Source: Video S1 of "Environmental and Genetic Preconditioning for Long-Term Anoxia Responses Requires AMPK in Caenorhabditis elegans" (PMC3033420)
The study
The authors raise worms at different temperatures, on different E. coli food strains, with a drug or with altered genes, expose the adults to three or four days without oxygen (anoxia, at 20°C), and examine them after 24 hours of recovery in air. Animals are scored for survival, and survivors for visible defects in morphology, behaviour or motility.

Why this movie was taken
It is one of two example movies illustrating how animals were scored after anoxia. It shows one wild-type (N2) adult hermaphrodite grown at 25°C on OP50 bacteria and then given three days of anoxia. The worm is on an agar (NGM) plate, imaged with a Zeiss stereomicroscope. The image is greyscale, single panel, with no fluorescent marker or colour code. The methods give one image every 2 s for at least 20 s; the file has 30 frames. No clock or scale bar is printed, and the scale is not stated.

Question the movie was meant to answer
How does this animal move and look after anoxia and recovery, and are there any visible defects in its motility or body?

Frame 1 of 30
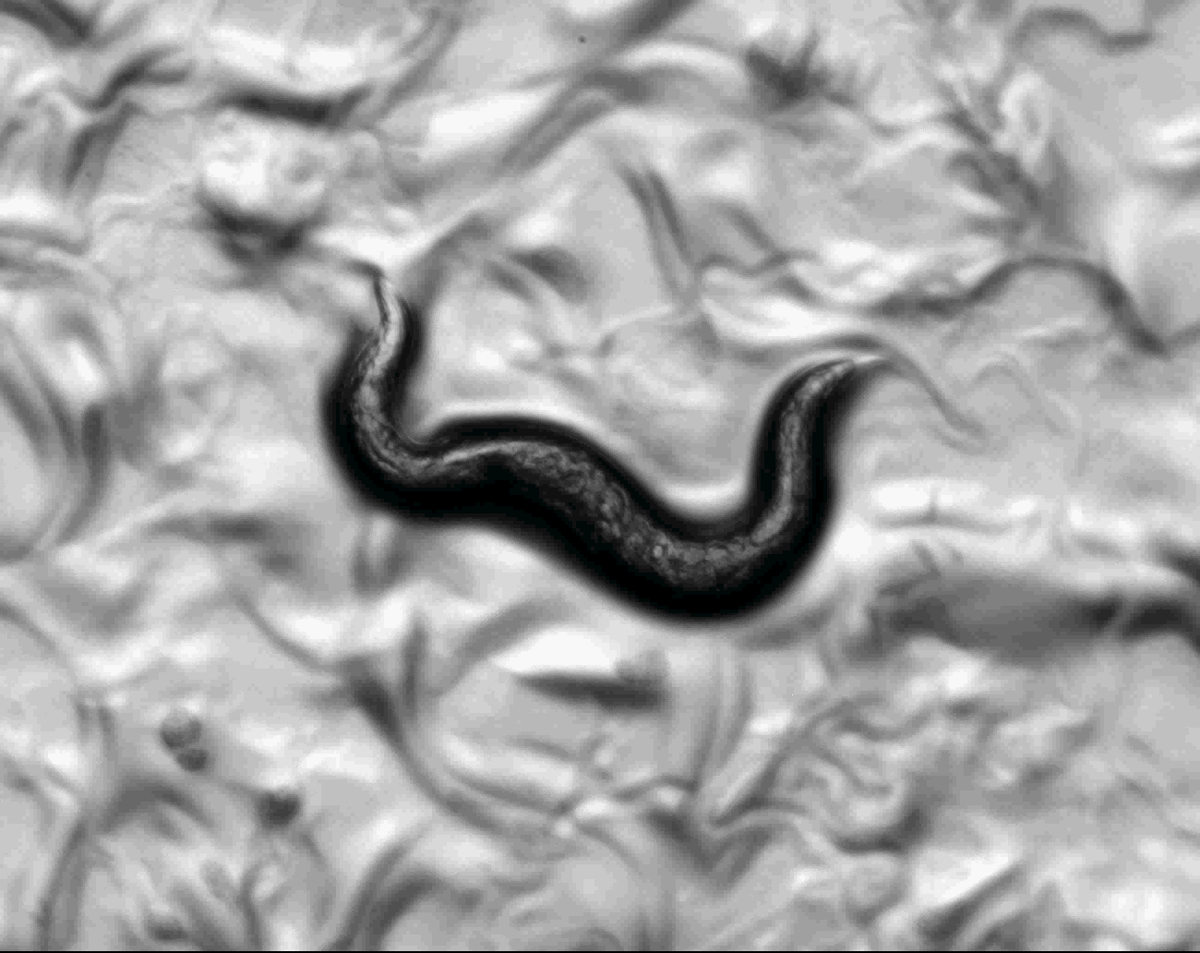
This adult hermaphrodite crawls by passing bends along its body. Motor neurons in the nerve cords excite body-wall muscle on one side while inhibiting the opposite side, and the pressurised body and elastic cuticle turn that alternation into a travelling wave that pushes against the agar. Both nerve and muscle need ATP. Without oxygen, C. elegans is known to enter suspended animation, stopping movement and feeding, so crawling after return to air tests whether energy supply, synapses and muscle have all recovered. The movie asks how completely this worm, raised at 25°C and kept three days in anoxia, has done so.

Here the worm holds a smooth S-shaped posture, with alternating bends and no sharp kink, so muscle tone and turgor are probably preserved along its length. The outline is continuous and tapers at both ends, with no obvious bulge or rupture. Granular contents fill the mid-body, probably intestine and gonad, though the dark edges, which come from light refracted by the rounded body, hide much of the tissue. I cannot yet tell head from tail with confidence. The posture fits a crawling animal, but a single image cannot separate active bending from a held pose; propagation of these bends in later frames will decide.

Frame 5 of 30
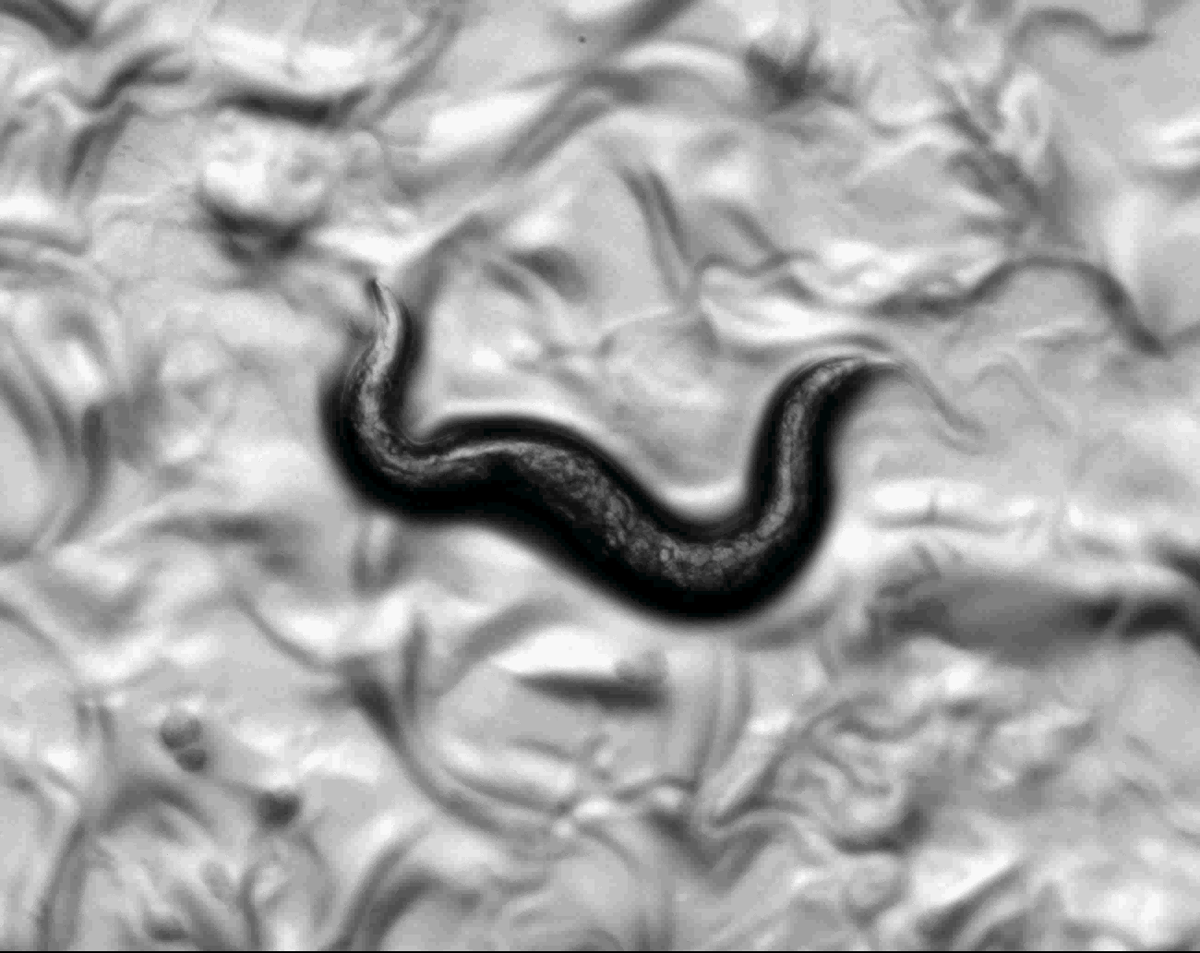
The worm makes one small, brief slide while its body bends stay almost unchanged on the agar. One end draws back slightly, mid-body granules shift the same way, and the opposite end edges forward. Simple shortening would not move both ends in one direction, so the body has slid along its own path by about 1% of its length. Nearly all of this happens in the first two nominal 2 s steps, and then the mid-body almost stops.

In normal C. elegans crawling, the bends also stay roughly fixed on the agar as the body threads through them, but an actively crawling adult covers far more ground in the nominal 8 s. Some neuromuscular activity has therefore probably returned, without sustained wave propagation so far. Damaged muscle, weak motor-circuit drive or a spontaneous pause could all explain this. Head and tail are still uncertain, so I cannot call the slide forward or backward.

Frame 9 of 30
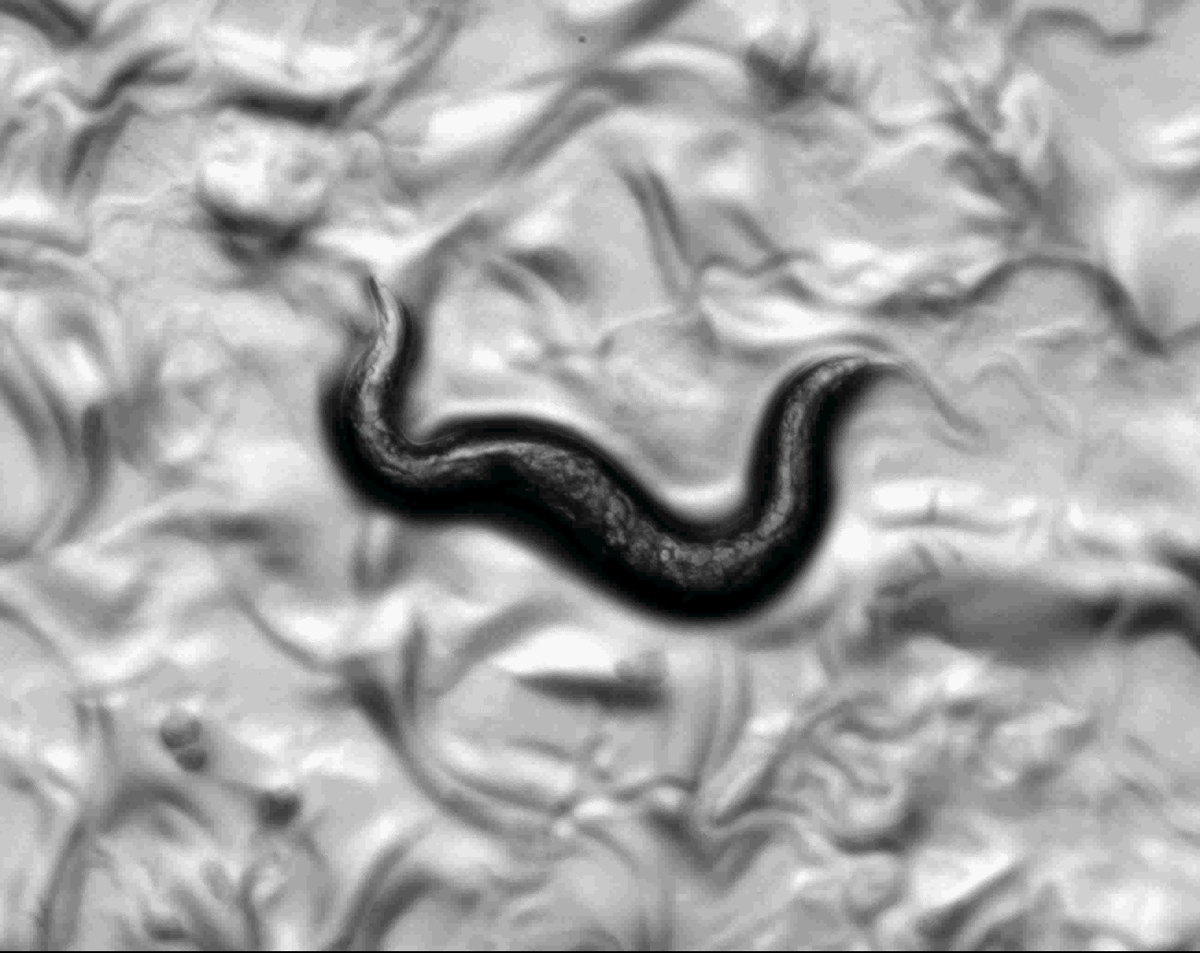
The worm has stopped crawling, and no bending wave passes along the body during this nominal 8 s. The mid-body granules hold their places on the agar, so the brief slide seen earlier has not developed into locomotion. The regions toward both ends, however, creep slowly outward in opposite directions, which lengthens the body by only about 0.3%. Because the middle does not follow either end, this is not propulsion. Longitudinal body-wall muscle is probably relaxing a little, or the elastic cuticle is recovering slowly after the slide.

The bends persist without travelling. Balanced low muscle activity could hold them, but so could cuticle elasticity and surface tension against the agar, so posture alone does not prove active tone. A motor circuit unable to drive a wave would fit, as would muscle damage, and so would a long pause. The outline still shows no gross bulge or rupture, making the lack of motility more evident than any body defect so far.

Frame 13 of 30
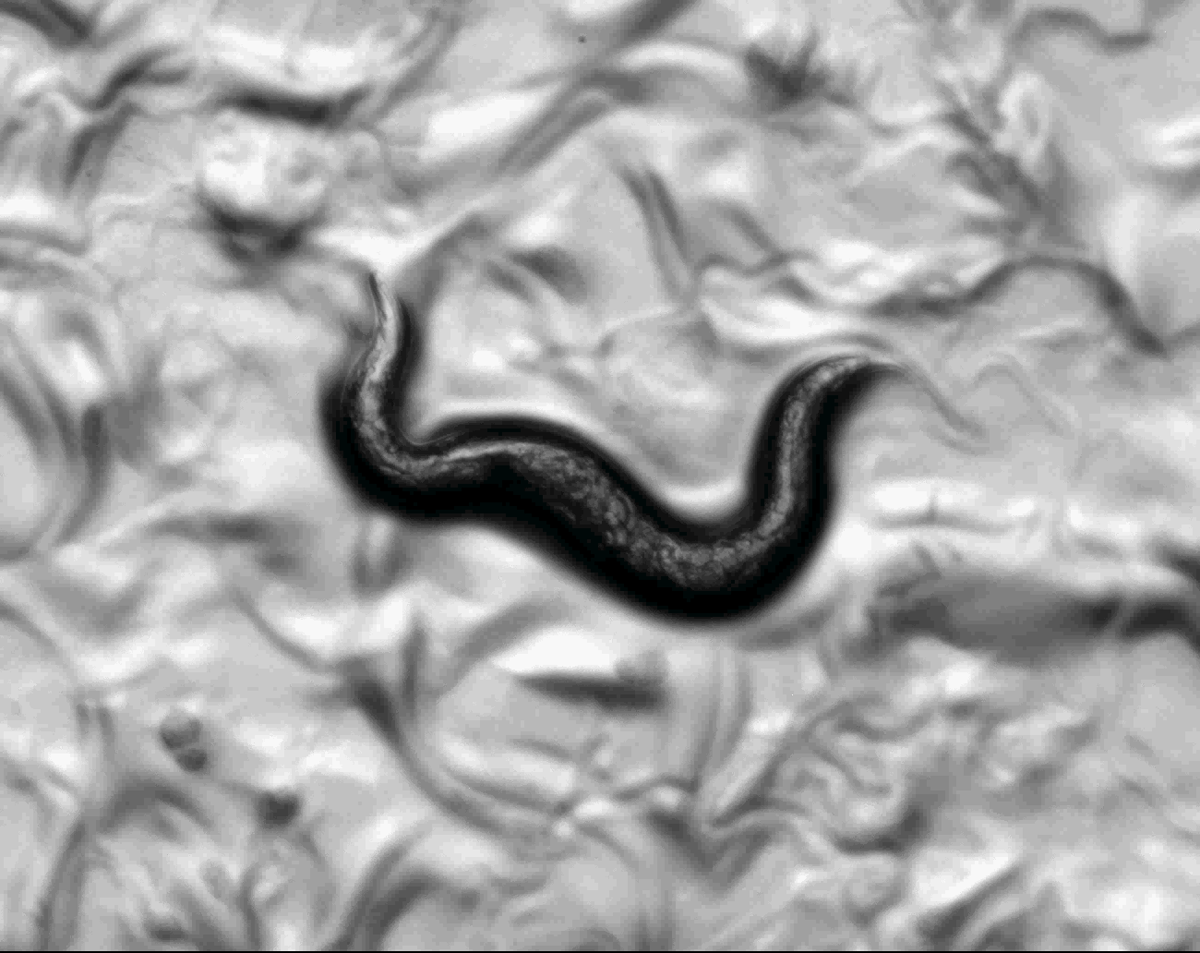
The worm stays in place, with no propulsive wave passing along its body during this nominal 8 s. The mid-body stays fixed on the agar and every bend is kept, while the two ends continue to creep apart, adding only about 0.25% to body length. A healthy adult can pause this long; in other work, activating the RIS neuron stops locomotion while muscle tone holds the posture [PMC6736843]. Impaired motor drive or muscle remains an alternative.

The more distinct change is internal and comes mainly in the last step. The mid-body granules keep nearly the same pattern until then, when a round granule near the lowest bend fades into its neighbours and the texture around it shifts, while the outline there barely moves. The surrounding agar stays equally sharp, so a general focus change is unlikely. A small displacement of gut or gonad contents, a weak body-wall contraction or a slight local roll could cause it. It does not by itself show that muscle is active, and it produces no locomotion. The outline still shows no gross body defect.

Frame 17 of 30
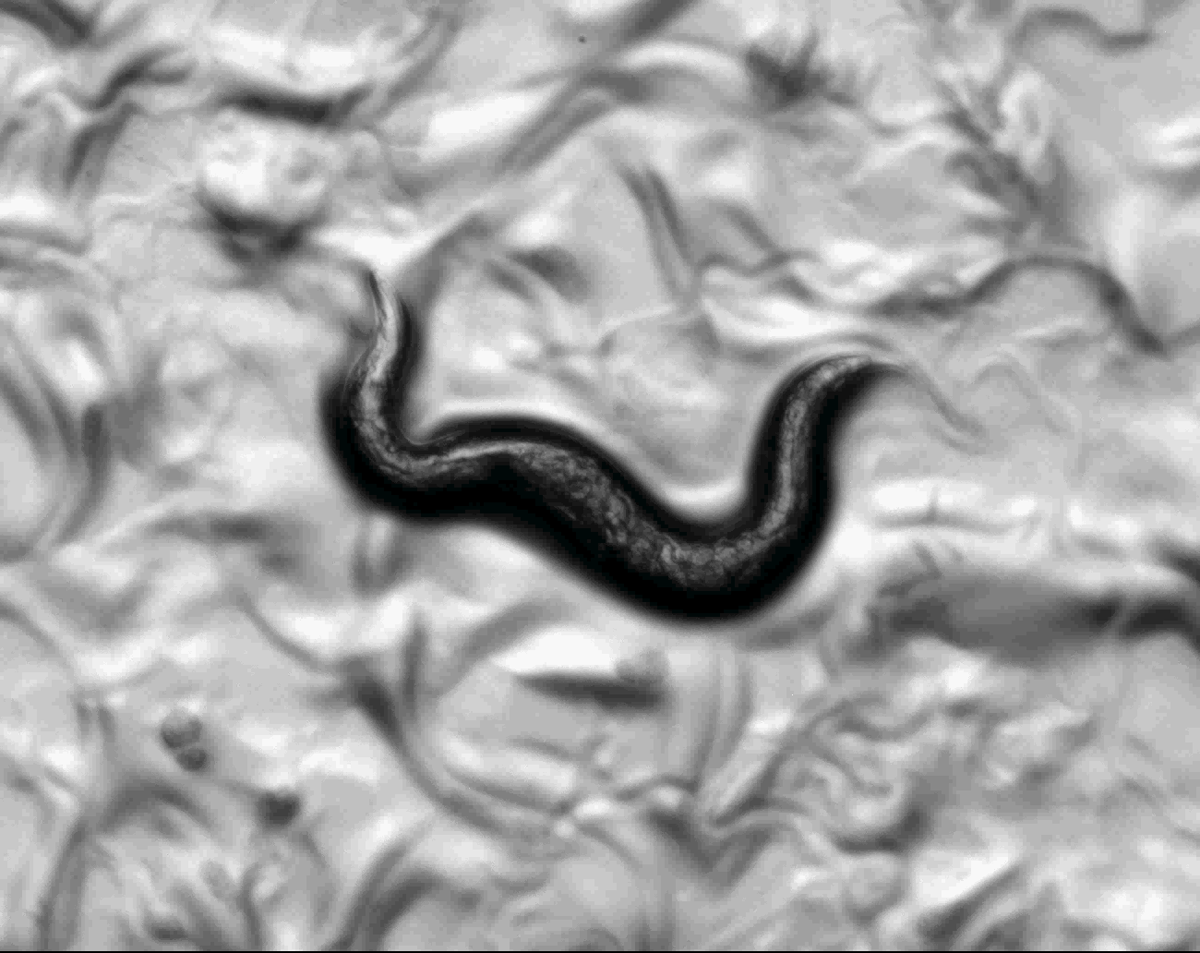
The worm remains stationary, with neither a propulsive wave nor a clear local twitch of the body wall during this nominal 8 s. The internal rearrangement near the lowest bend continues through the first two steps and then stops, so it was a brief settling of contents over several seconds, not a flicker in one image. Gut or gonad contents have probably shifted, but nothing shows what pushed them. Both ends keep creeping apart, by about 0.3% of body length, while the mid-body holds its place. Such a slow, smooth drift fits relaxation better than contraction.

Locomotion has now been absent for about 24 s. Weak motor drive, damaged muscle and quiescence all remain possible. Lack of crawling does not mean all muscle has failed: in feeding C. elegans, the intestine triggers a defecation contraction about every 45–60 s (50–60 s in one study [PMC4657007]). A similar contraction later would show that some muscle still responds, though a brief one could fall between images. The body still shows no obvious bulge or rupture.

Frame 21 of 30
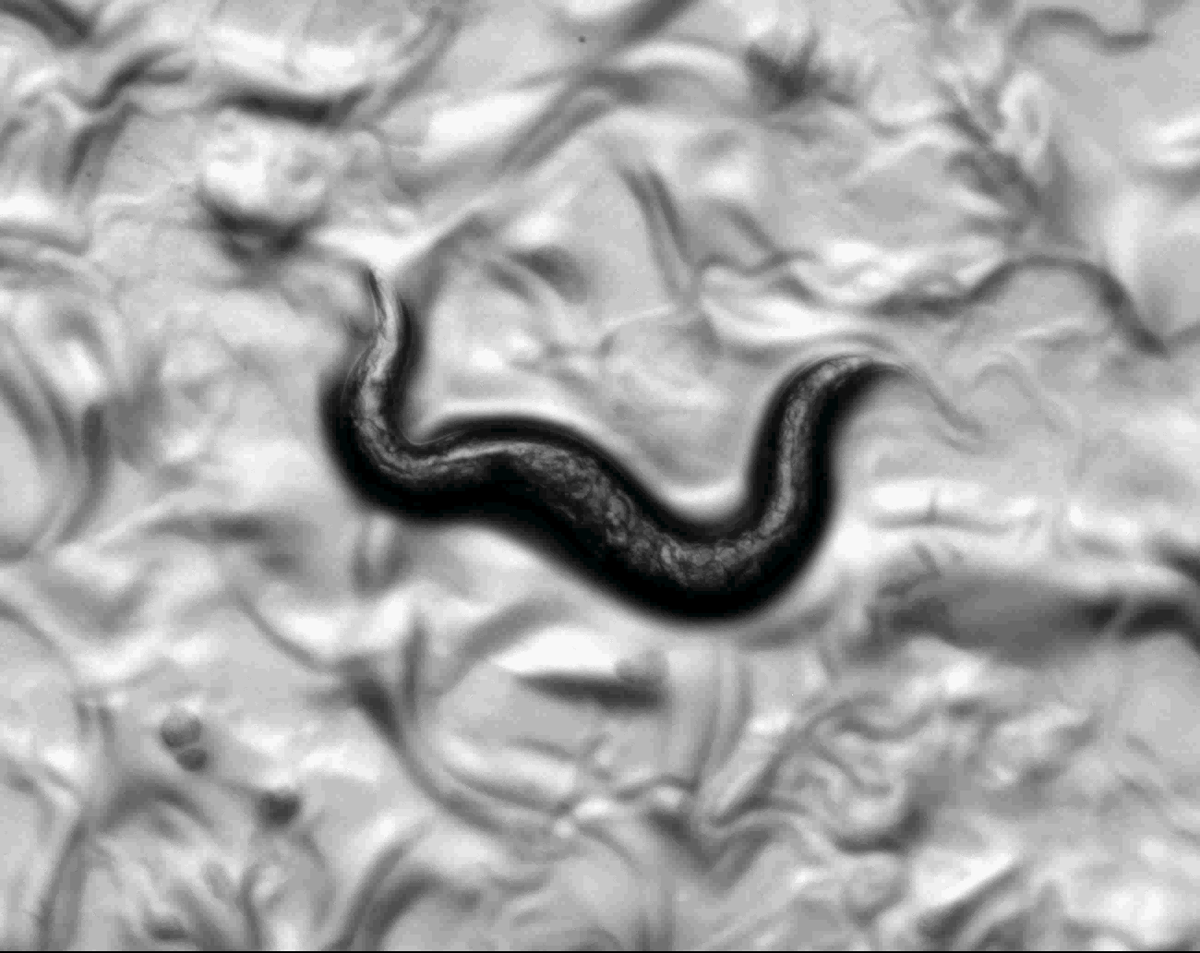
The worm still does not crawl: the mid-body and every bend keep their positions on the agar, and no propulsive wave passes along the body. Locomotion has now been absent for about 32 s on the nominal timing. That keeps weak motor drive or damaged muscle in play, but duration alone cannot separate either from quiescence.

The mid-body is also quiet inside. The granules near the lowest bend keep their pattern, so the internal rearrangement of the previous interval has ended. The ends still creep apart, but more slowly, adding only about 0.15% of body length. Since the stillness began, the body has lengthened by about 1% at a falling rate, as expected if muscle or cuticle is easing toward a resting state.

No defecation-like contraction is evident. About 40 s of nominal recording is shorter than a typical cycle in feeding worms, so this says little about whether that muscle programme survived. The continuous outline still points to reduced motility rather than a gross body defect.

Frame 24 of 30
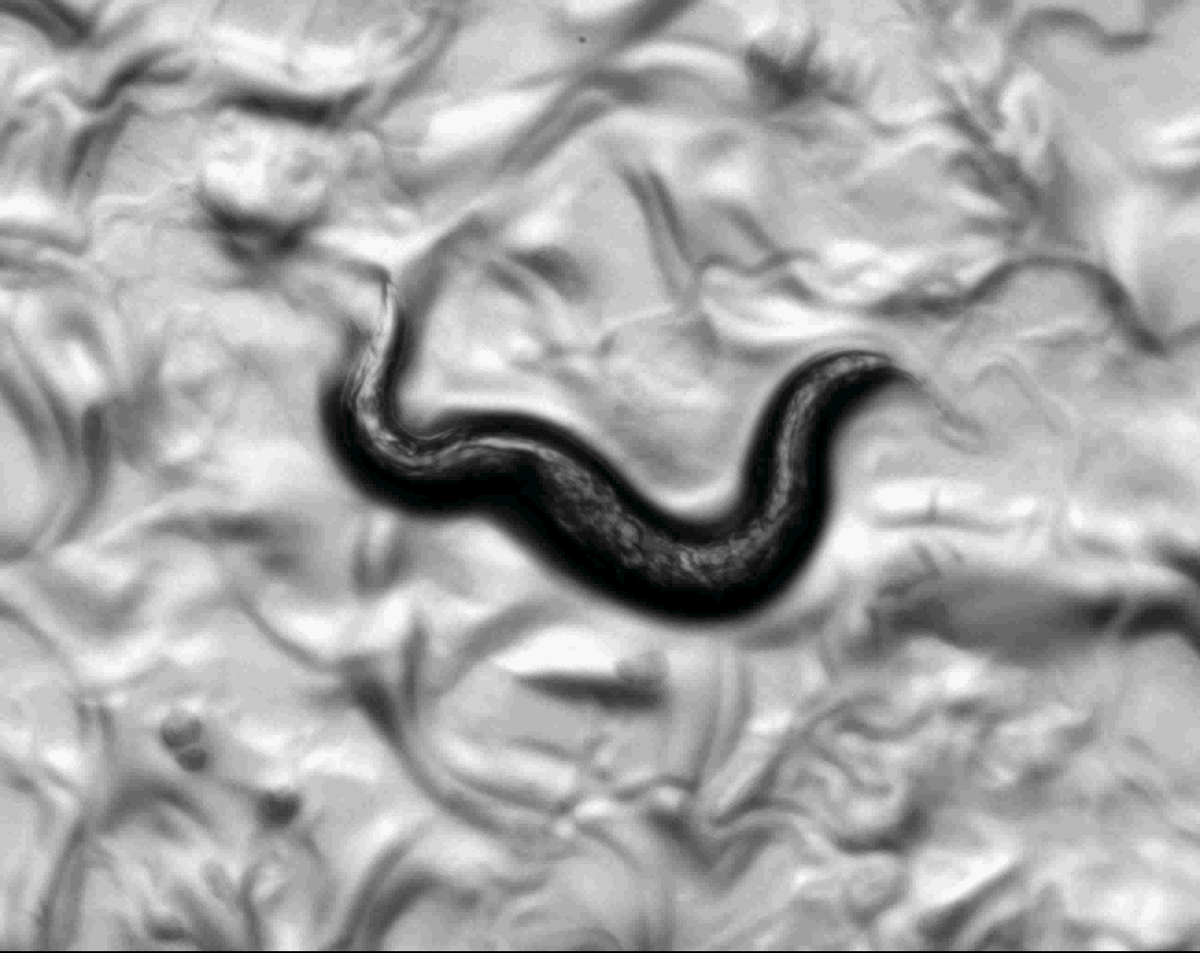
The worm is moving again, so at least some body-wall muscle can still contract after roughly half a minute of stillness. It stays still at first, then during the last two intervals (nominally 4 s) one end draws inward while the opposite end edges outward. The body has slid about 2% of its length along its existing bends, in the same direction as the slide at the start. The mid-body texture also changes from rounded granules to more streaked contents, probably because gut or gonad shifted, the body rolled slightly, or motion blurred them.

This argues against complete muscle failure. Weak or intermittent motor drive, perhaps with partly damaged muscle, would fit, as would waking from a quiescent pause; no full wave follows. The two slides lie about 40 s apart, not far from a defecation cycle, but two events cannot establish a rhythm, and movement of both ends in one direction fits a crawling attempt better than a local posterior contraction.

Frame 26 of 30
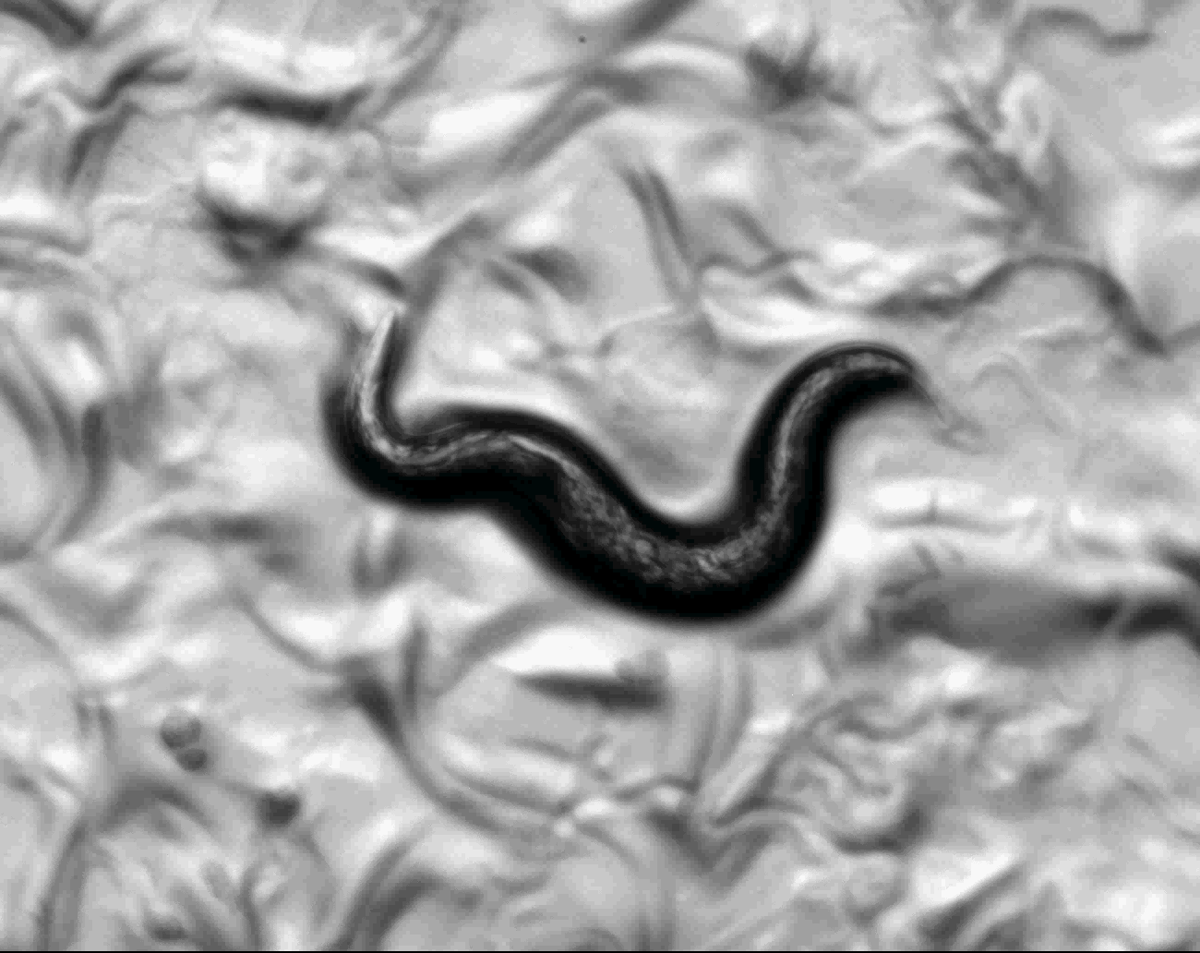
The worm is now crawling weakly, continuing the slide that began just before this interval. The body near the trailing end withdraws by a similar step in both nominal 2 s intervals, the mid-body granules shift the same way, and the opposite end advances. The body therefore threads through its bends by roughly 2.5% of its length. Because the bends stay nearly fixed on the agar, they must travel a little along the body, so motor neurons and muscle in several regions are probably producing a shallow, coordinated wave rather than a local twitch.

This argues against complete paralysis and makes an isolated posterior defecation contraction less likely. At about 0.6% of body length per second, it is far slower than active crawling in a healthy adult, which fits weak or intermittent drive, perhaps with impaired muscle, though dwelling worms on food also move slowly [PMC3610905]. As the end withdraws, a dark mark that had bordered it stays behind on the agar, so that mark belongs to the track and not to the worm.

